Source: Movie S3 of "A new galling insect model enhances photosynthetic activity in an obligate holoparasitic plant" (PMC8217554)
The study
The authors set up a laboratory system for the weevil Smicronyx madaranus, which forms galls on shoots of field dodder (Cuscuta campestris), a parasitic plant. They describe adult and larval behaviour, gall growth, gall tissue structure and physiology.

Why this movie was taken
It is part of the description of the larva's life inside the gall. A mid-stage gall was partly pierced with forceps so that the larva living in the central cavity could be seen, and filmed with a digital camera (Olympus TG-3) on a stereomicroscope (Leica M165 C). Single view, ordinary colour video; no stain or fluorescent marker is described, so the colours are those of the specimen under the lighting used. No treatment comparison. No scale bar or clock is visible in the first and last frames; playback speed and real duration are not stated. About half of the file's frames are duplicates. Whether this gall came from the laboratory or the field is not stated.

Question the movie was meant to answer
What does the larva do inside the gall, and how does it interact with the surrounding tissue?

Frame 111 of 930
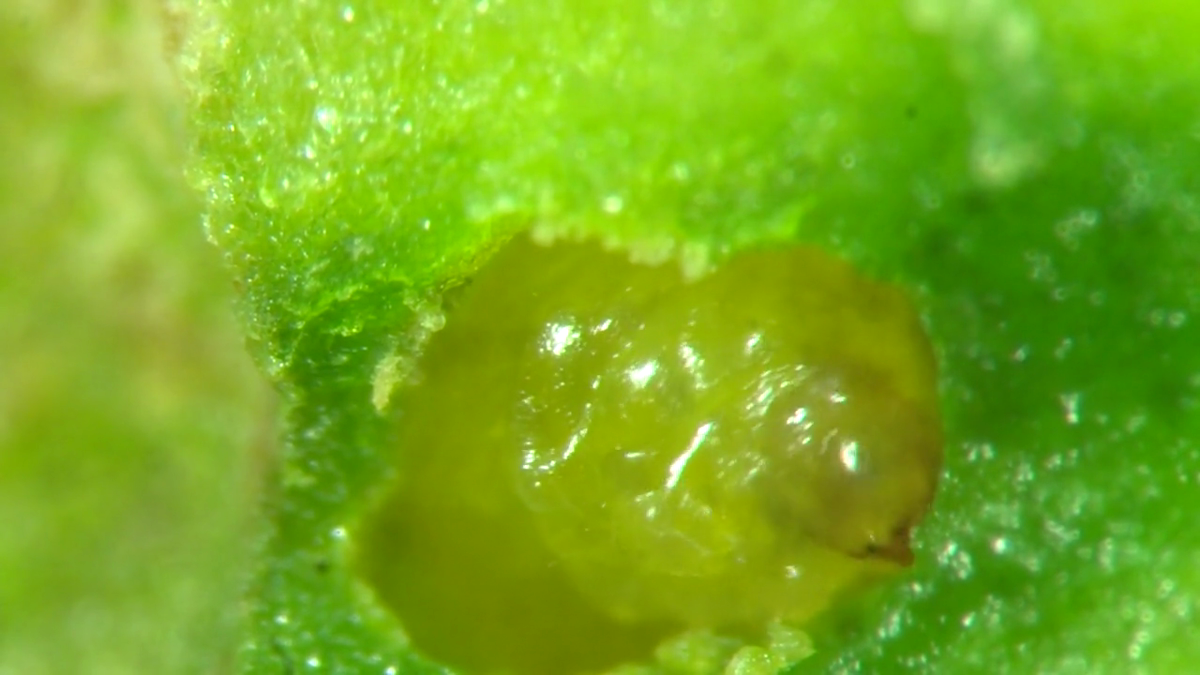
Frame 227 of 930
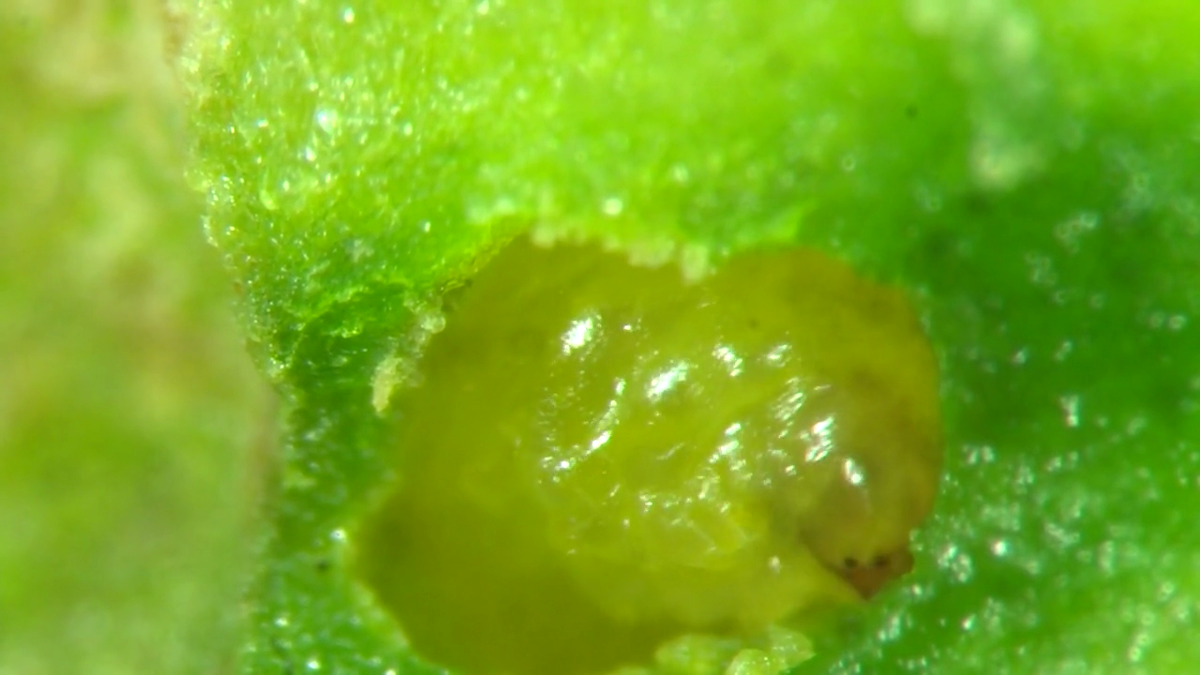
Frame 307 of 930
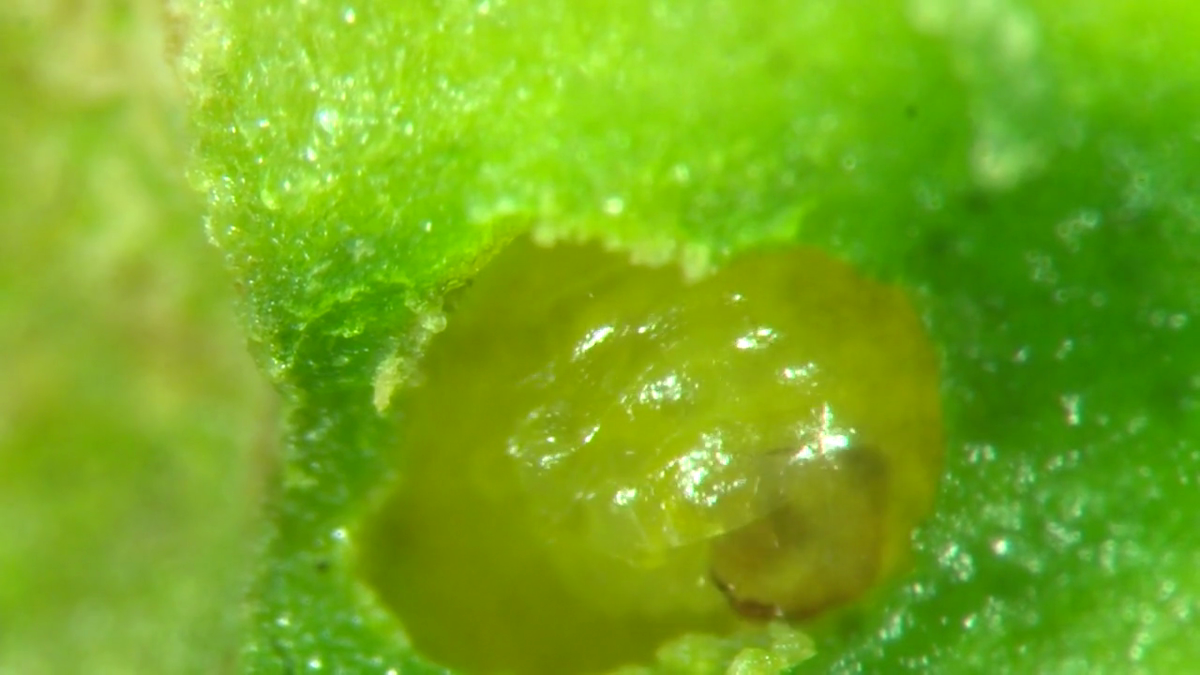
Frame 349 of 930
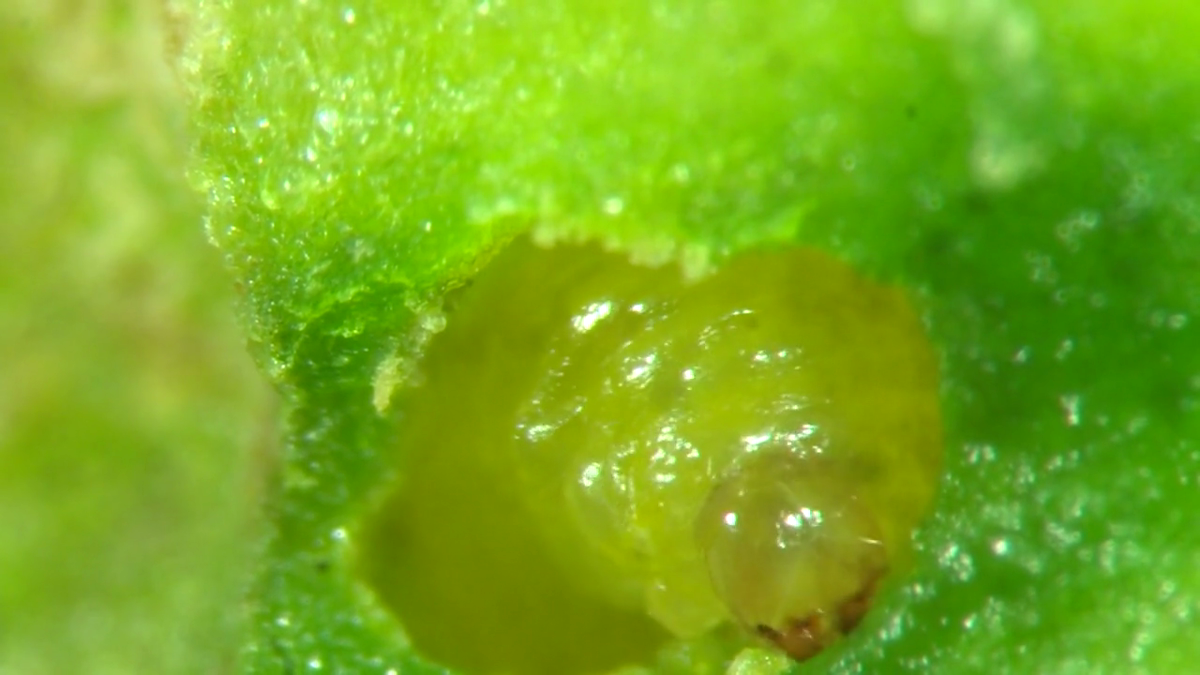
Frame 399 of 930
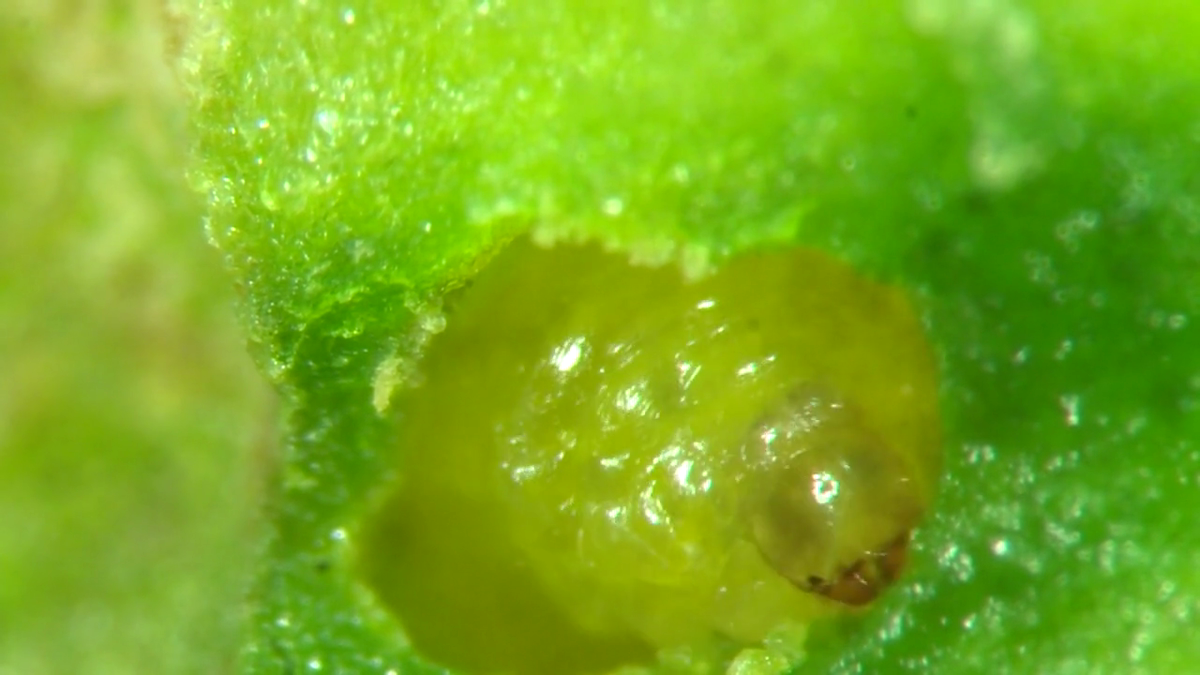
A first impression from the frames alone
Slow alternation between a head-out state and a hooded, pressing state, about three times in the clip. Sampled frames fall into two body states. In the head-out state the capsule is a clear dome and trunk creases are short and scattered (about 1-54, 319-425, 584-716). In the hooded state the thorax covers much of the capsule, the head is sunk toward the wall and strong oblique furrows form behind it (about 107-292, 451-557, 769-849). Hooding starts near frames 80-107, 451 and 769; it ends near 300, 581 and 875, so one round takes very roughly 300 frames. The notes described single bouts and fast strokes, not this slower layer. A slow motor programme, such as a feeding bout followed by searching, with fast jaw strokes nested inside it, is my inference. Three rounds cannot establish regularity, partial hooding occurs at 372, and about half the frames are duplicates, so real time is unknown.

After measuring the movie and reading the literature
Gall larva: no slow cycle, two rhythmic bouts
One weevil larva filmed in an opened plant gall did not flip between two clear postures on a slow cycle, but in two short stretches it moved its front end in a few fairly even strokes, which fits ordinary feeding in bouts.

What came out against the finding first. The reader's two body states and slow cycle are not supported. In one larva, visible head area forms a single broad spread, depends strongly on where the head lies (R2 0.61-0.81, partly circular), and only 2 of 3 head-out stretches show more capsule than the hooded ones, the third being weakened by mask clipping. No recurrence at 200-440 frames exceeds a drifting-noise null, though three rounds give little power. The three hooded bouts do not resemble one another (correlation 0.07, -0.22, -0.21): a pulsing partial cover, a true thoracic fold, and a head pressed to or behind the rim.

What holds. Oblique trunk furrows are about twice as long in the hooded stretches (125 vs 57 px, AUC 0.79), and mouthparts are seen less there (AUC 0.18). So the labels capture a real difference, mostly in head position and tilt, without two discrete states.

A faster layer appears in 2 of 3 hooded bouts and 0 of 3 head-out stretches. A sliding self-similarity test finds strokes repeating every 34-40 file frames at about 105-290 and 745-835. Each window gives p=0.01, about 0.07 after correction for seven windows, some of which overlap or were widened after a first look. The evidence is mixed: 17-frame spectral peaks are at least as strong, the background has a weak lag-40 peak in bout 1 and an 18-frame one at 717-768, and there are only about five and two to three cycles. Mouthparts pulse visibly in bout 1 only, at 149, 167, 191, 225 and 261, not perfectly evenly.

I first thought that contact with the right wall switches the strokes on. My own numbers speak against that: the head lies as far right in four other stretches where rhythm is absent or only starting, and the rhythmic bouts differ in height. What starts the strokes is untested. That they are bites is inferred, since the mouth is hidden at the rim, and disturbance by piercing is not excluded.

My reading is ordinary intermittent feeding with reorientation. The paper says the larva feeds vigorously and captions the movie as feeding, without temporal structure in the passages read; Figures 1, 3 and 7 show no behaviour. Feeding in bursts is known by sound from hidden weevil larvae. The other two movies show adults, so nothing repeats. Several larvae in intact galls, with a clock, are needed.

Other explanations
1. Slow two-state motor programme, round about 300 frames: for, three labelled episodes, furrow AUC 0.79, mouthpart AUC 0.18; against, unimodal area, no slow recurrence, three unlike postures. About 0.08; low power means not excluded.
2. Escape, bracing or defence after piercing and light: for, gall was opened with forceps; against, nothing measured here separates it from feeding; only the authors' statement of feeding argues against. About 0.15; could coexist.
3. Pure viewing effect (rim, tilt, specular light): explains much of the area signal and bout 3's look, not the fold in bout 2. Weak background lags near 40 (bout 1) and 18-20 (717-768) show that some scene-wide fluctuation exists, but there is no background lag-34 peak. About 0.07 as sole cause.
4. Heartbeat, gut or ventilation: for, whole front end moves; against, rhythm off for most of the clip and mouthparts pulse in bout 1. Under 0.05.

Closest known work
Nearest opened: PMC8003406 (burst/larva passages): hidden Sitophilus oryzae larvae give feeding-sound pulses grouped in bursts. Same: concealed weevil larvae with intermittent feeding trains. Differs: sound in grain, many larvae, no posture.
PMC8781270 (opened in part): adult date stone beetle filmed with a TG-3; gnawing, debris removal, pauses and turns coded. Differs: adult, minutes scale.
PMC10816246 (opened in part): same weevil; larval feeding drives gall enlargement; movies are gall formation and adult locomotion.
PMC8217554 (source, opened in part): vigorous feeding stated.
Search openings only: PMC9944182 (Manduca feeding bouts), PMC6784092 (caterpillar biting rate used in a robot), PMC6780318 (root-borer feeding bursts).
Left as new: a visual description of such bouts in one gall-living Smicronyx larva, no new principle.

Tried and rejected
My earlier claim that the rhythm occurs only when the mouth is held at one place on the right wall: withdrawn, because head positions in checks contradict it.
Segmentation: threshold too strict; inpainted version returned nothing, then leaked onto the trunk (its bimodal areas and R2 0.94 discarded). A check areas agree in trend but have specular notches.
Longest highlight does not discriminate. Spectral peaks of 64-76 frames in short windows not kept.
Frame repetition in kept frames excluded; slow shift of a few pixels registered out; keyframe-like background jumps near 251, 501, 751 do not match bout edges.
Not run: blind hand-scoring of the fold, a test in head-fixed coordinates, any test of bite or tissue loss. Not possible here: other larvae, intact gall, real time.

